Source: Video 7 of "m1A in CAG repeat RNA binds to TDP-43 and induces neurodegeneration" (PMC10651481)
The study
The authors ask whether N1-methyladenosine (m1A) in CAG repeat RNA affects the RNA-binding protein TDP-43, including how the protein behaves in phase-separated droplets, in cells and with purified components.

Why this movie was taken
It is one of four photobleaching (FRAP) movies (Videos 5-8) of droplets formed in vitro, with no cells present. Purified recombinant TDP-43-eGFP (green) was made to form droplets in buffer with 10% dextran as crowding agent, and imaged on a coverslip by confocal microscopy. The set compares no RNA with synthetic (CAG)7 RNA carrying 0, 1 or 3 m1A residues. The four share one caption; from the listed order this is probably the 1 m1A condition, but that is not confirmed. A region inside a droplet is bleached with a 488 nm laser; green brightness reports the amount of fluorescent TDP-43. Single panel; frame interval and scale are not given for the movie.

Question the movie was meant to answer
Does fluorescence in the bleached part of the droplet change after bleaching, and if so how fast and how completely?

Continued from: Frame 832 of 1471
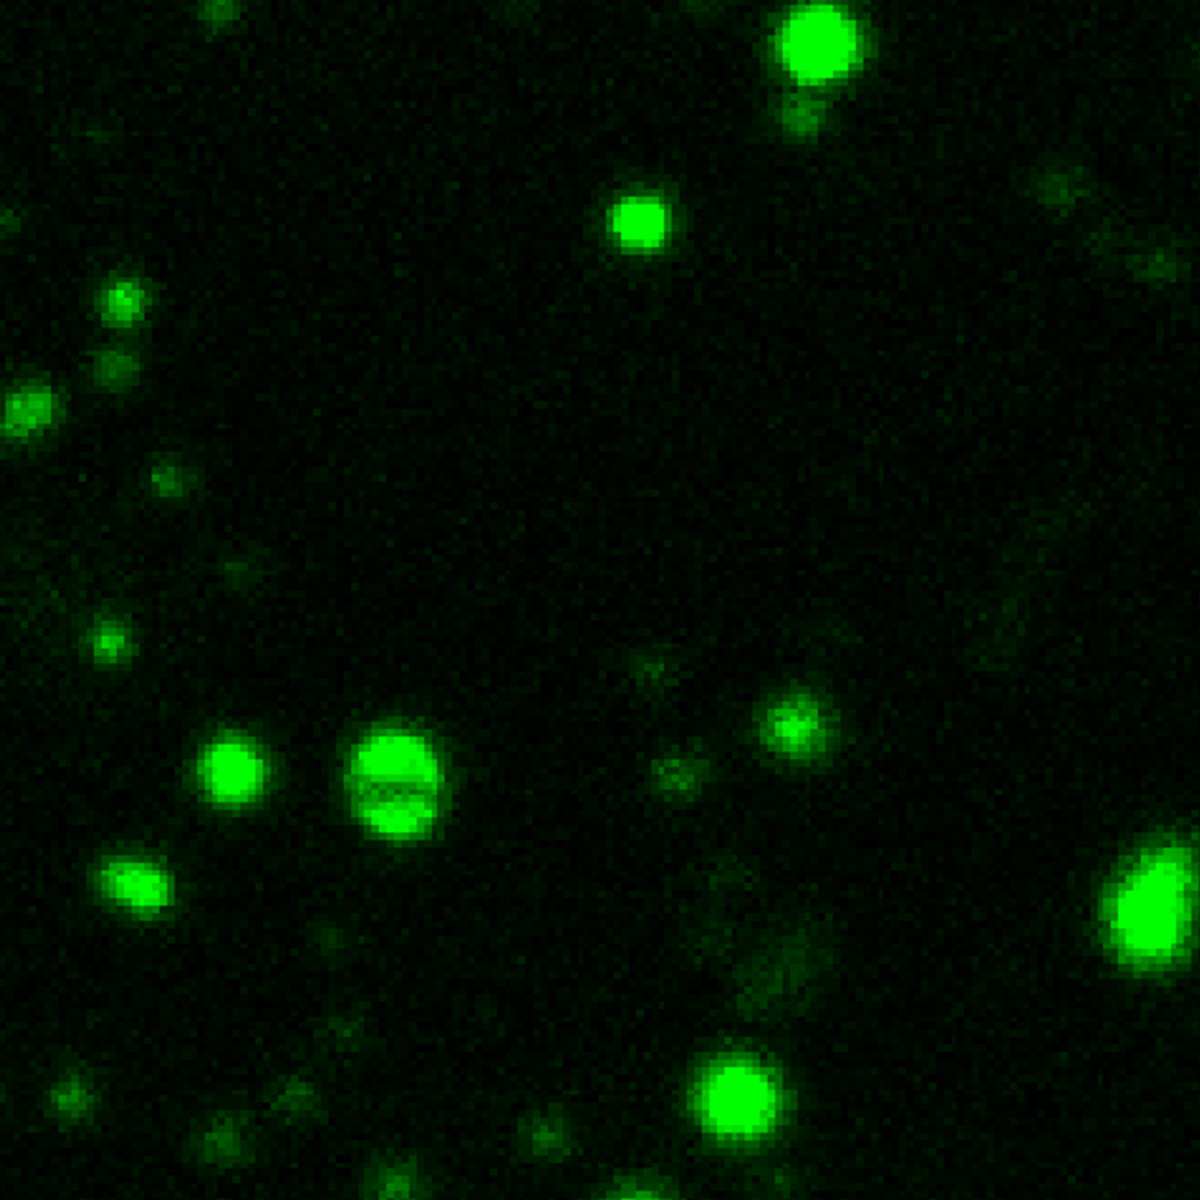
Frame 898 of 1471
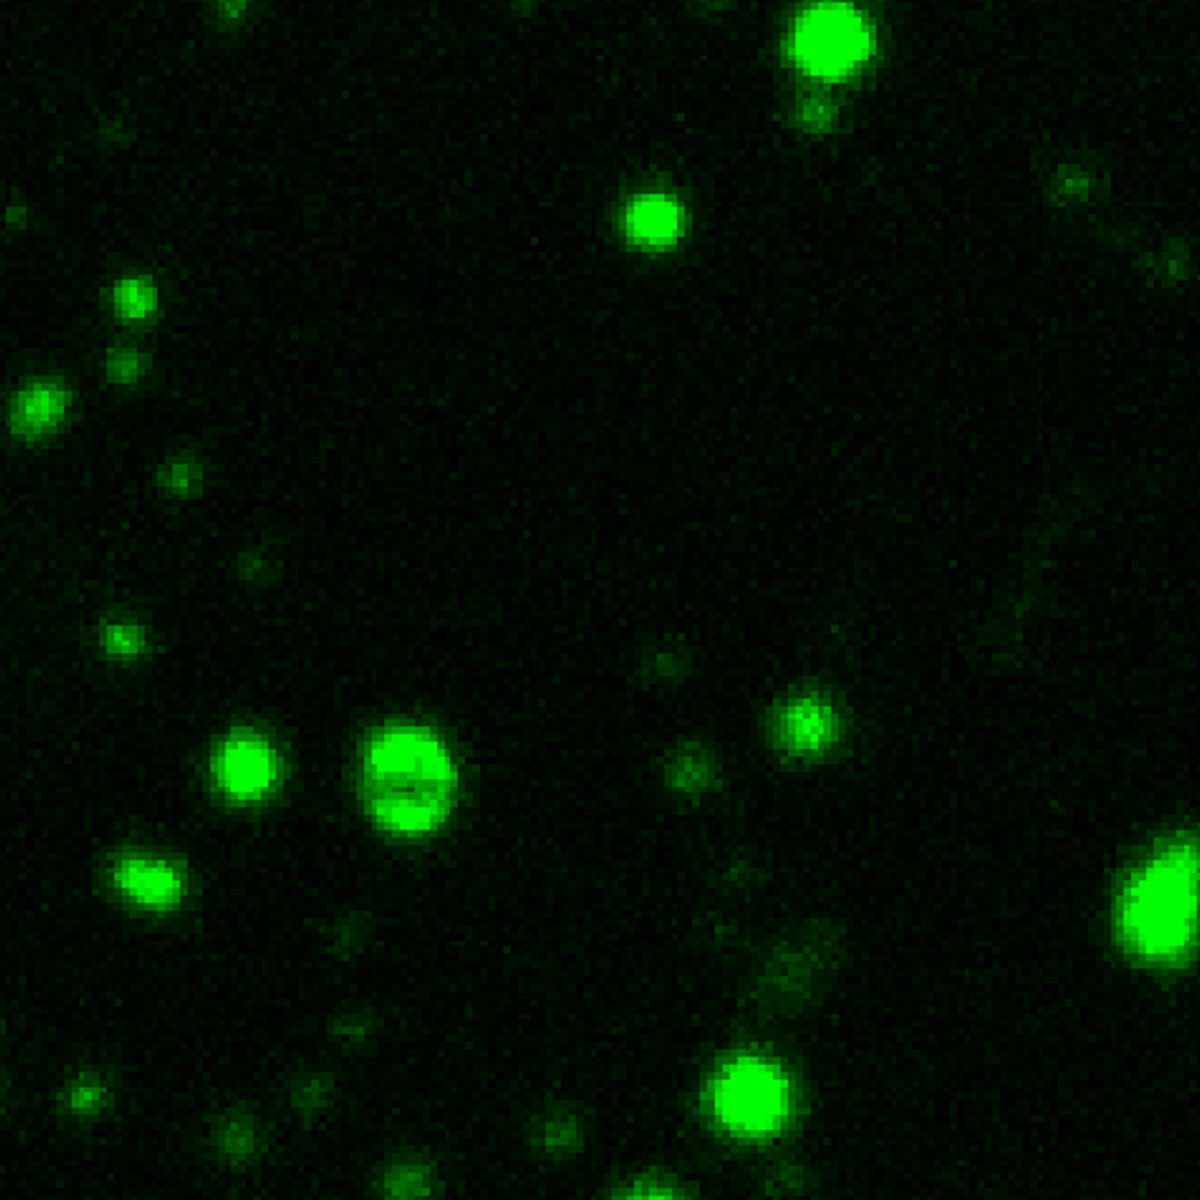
TDP-43 in the target droplet looks somewhat more mixed at about 61% of the movie. The darkest part of the bleached band has shrunk from a strip crossing most of the droplet to a short central patch, and most of the rest of the band now has an intermediate signal. Unbleached protein replacing bleached protein from both caps and the droplet's edge would leave the centre for last. The band is shallower, with its core near 60% of the larger cap's displayed level, and blends gradually into the caps, which fits gradual interchange better than a sharp front moving inward.

Fluorescence also joins the caps along one side. This is the end of the band that has been brighter from the start, so it probably reflects an uneven bleach or a favoured route of supply rather than noise. The caps show no clear draw-down, though saturation could hide it.

The round unbleached neighbour is about as bright as before, and the elongated one has still not rounded up, so slow exchange in a viscous or partly gelled phase remains the best fit.

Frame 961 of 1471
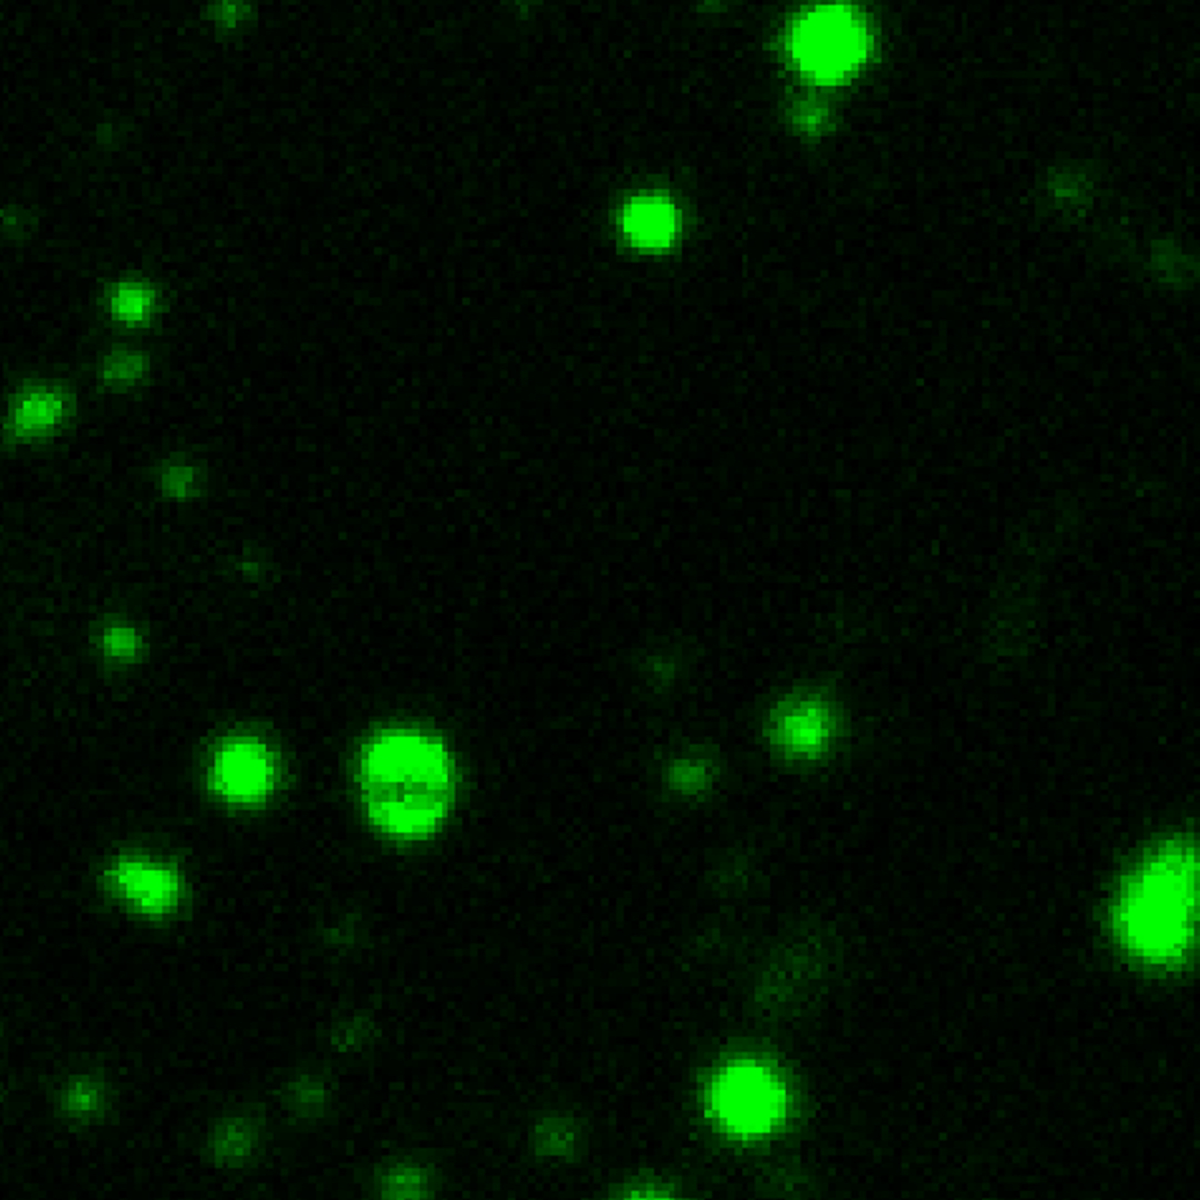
TDP-43 in the target droplet stays in the more mixed state reached at frame 898, and by about 65% of the movie the bleached band also looks narrower. Most of the band keeps an intermediate signal, with only a small, irregular dark patch near its middle. The shallower core has therefore persisted into a second recorded image and brightened a little more, which favours gradual replacement of bleached by unbleached protein over a single noisy frame. The larger cap's fluorescence now reaches further inward, consistent with supply from the droplet's own reserve.

The end of the band that linked the caps at frame 898 is still the brighter end, although the link is less distinct. Replacement is still incomplete, and a slow or immobile fraction may remain.

The round unbleached neighbour stays bright. The elongated one again looks uneven and lobed, so its smooth outline at frame 832 was probably not lobes merging.

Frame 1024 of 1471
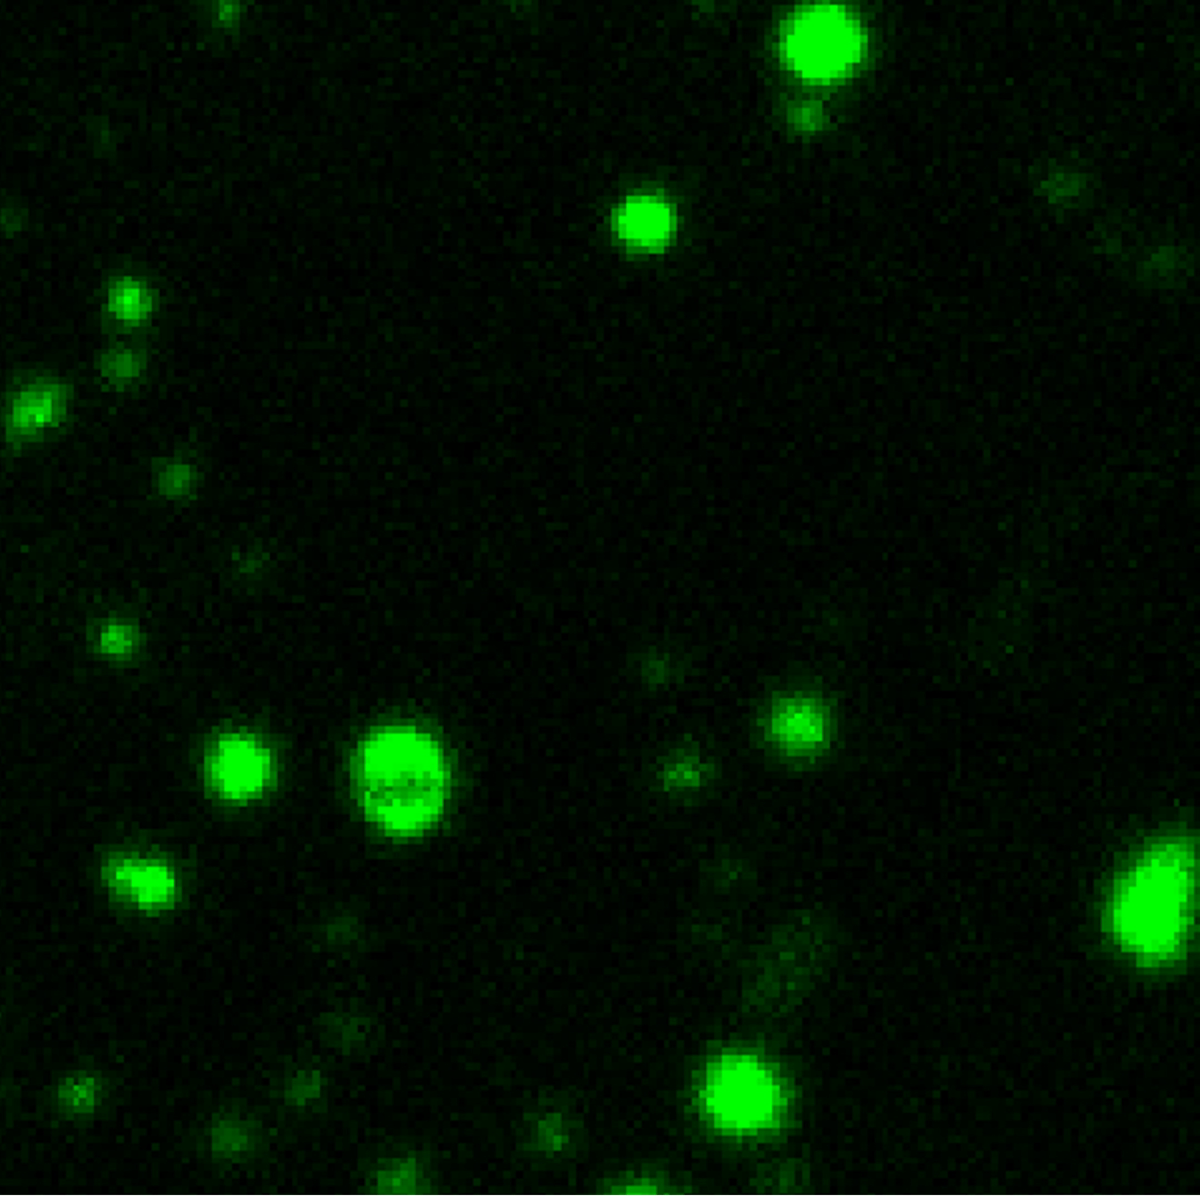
TDP-43 in the target droplet shows only a slight further gain by about 70% of the movie, and it keeps the gain seen since frame 898. The bleached band still has an intermediate, now mottled signal, with dark specks scattered across it instead of one central patch. The shallower core has therefore persisted again, which supports slow replacement of bleached by unbleached protein. The specks are near the noise level and need not be distinct immobile clusters.

The band is about as wide as at frame 961, so the narrowing seen there has held without progressing. Recovery remains incomplete, whether because exchange is very slow or because some protein is tightly held.

The round unbleached neighbour keeps its signal, and the elongated one still has two lobes, consistent with a viscous or partly gelled phase or with adhesion to the coverslip.

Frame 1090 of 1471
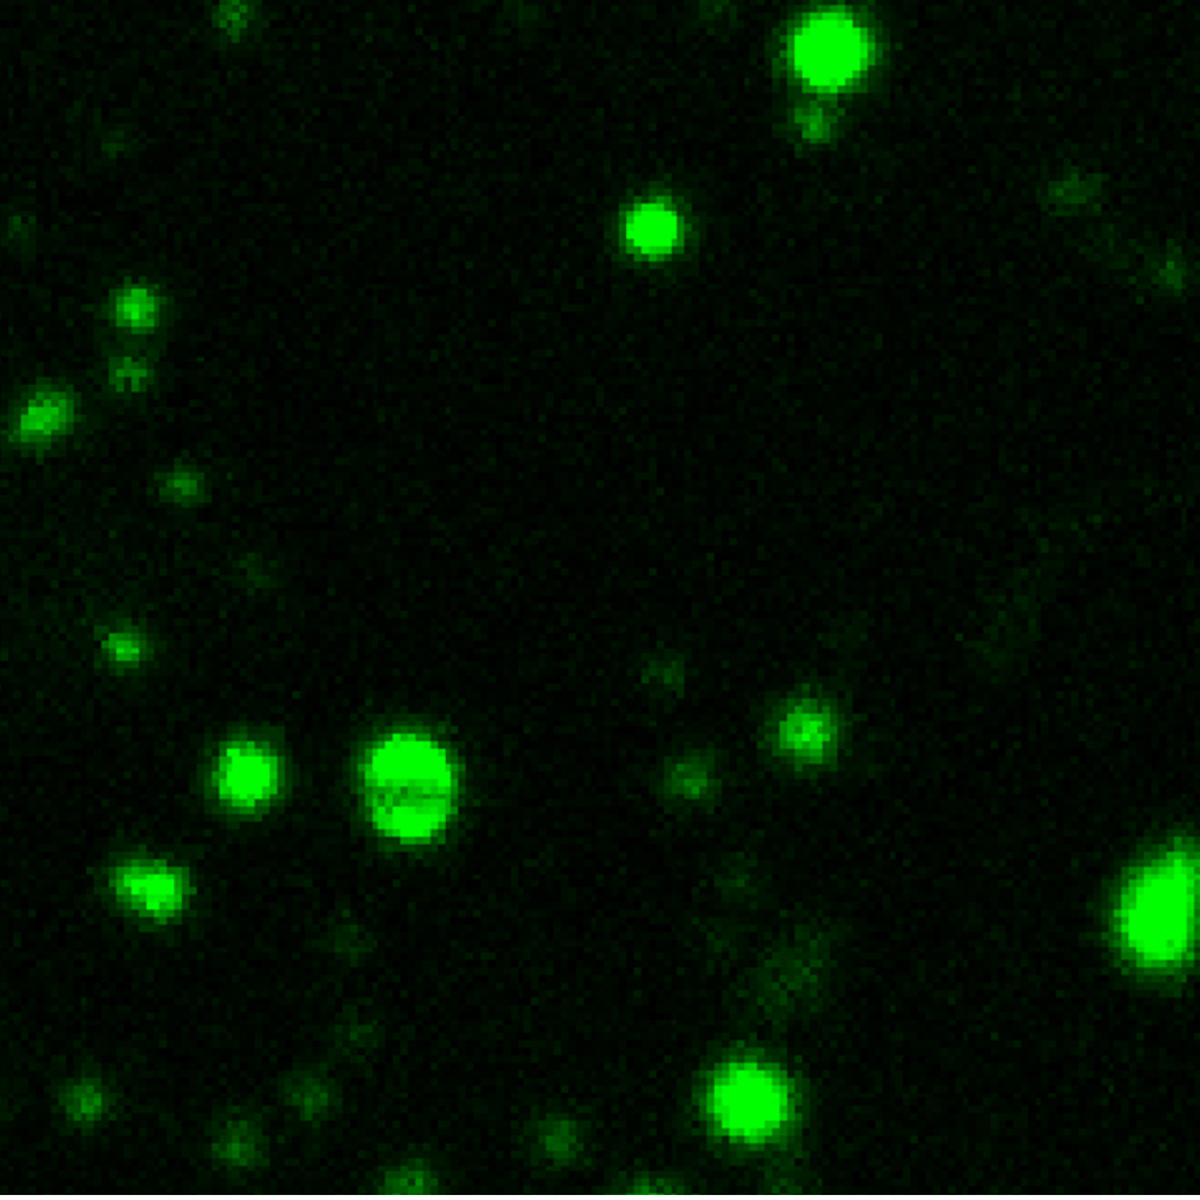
TDP-43 in the target droplet looks slightly more mixed by about 74% of the movie. The bleached band keeps its intermediate signal with fewer very dark specks than at frame 1024, and the smaller cap looks fuller along its inner edge. The shallower band has now lasted since frame 898, while the round unbleached neighbour is no brighter, so a general gain in signal is unlikely to explain it. Slow replacement of bleached by unbleached protein remains the best reading, although this interval's step is close to noise and the cap edge has reversed before.

The larger cap still meets the band at a fairly straight edge, so replacement is incomplete and some TDP-43 may be held in long-lived contacts. The elongated neighbour's lobes are less distinct again, but it remains elongated, and since earlier smoothing did not last, this is not evidence of fusion.

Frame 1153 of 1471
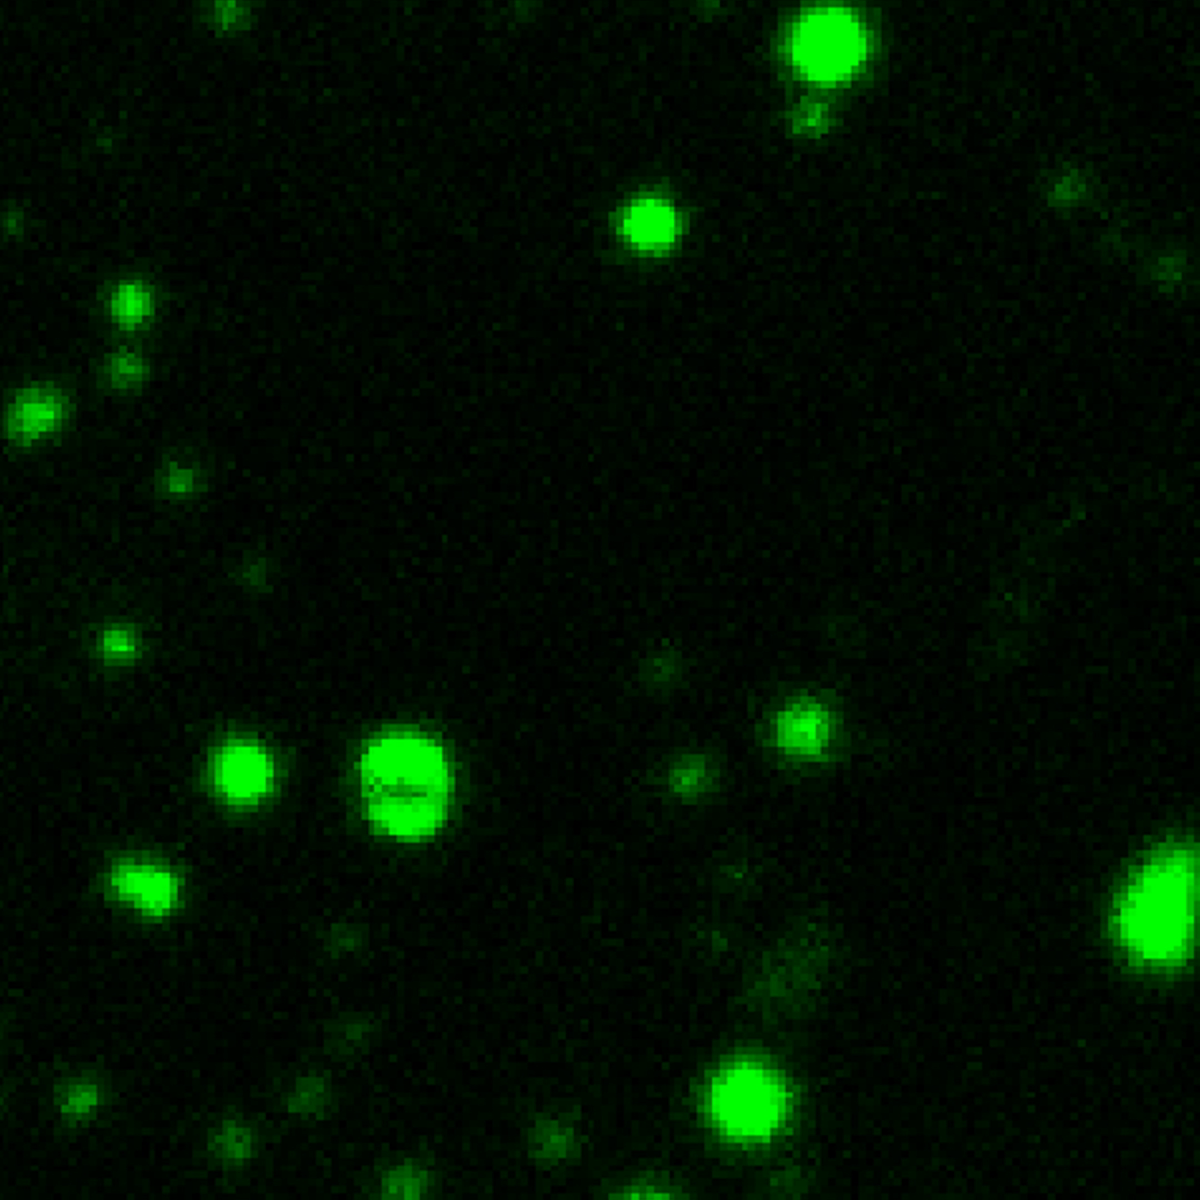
TDP-43 in the target droplet looks more mixed by about 78% of the movie: the bleached band has shrunk to a thin, broken dark line, and the intermediate zone that lay toward the smaller cap at frame 1090 now matches the cap. This is the narrowest the band has been. Unbleached protein entering from both sides, with bleached protein leaving, would leave such a remnant near the middle. The line's core is no brighter than before, so the filling is at the band's margins. Because the display saturates, a small rise in an already intermediate zone can look like complete filling, so replacement there may be less complete than it seems.

The whole droplet has gained almost nothing over this interval and the round unbleached neighbour's total signal is unchanged, so the thinning needs to persist before it counts as progress. Fluorescence again joins the caps along the side that has been brighter throughout. The remaining line still marks slowly replaced or tightly held protein. The elongated neighbour remains uneven and unrounded, consistent with a viscous or partly gelled phase or with adhesion.

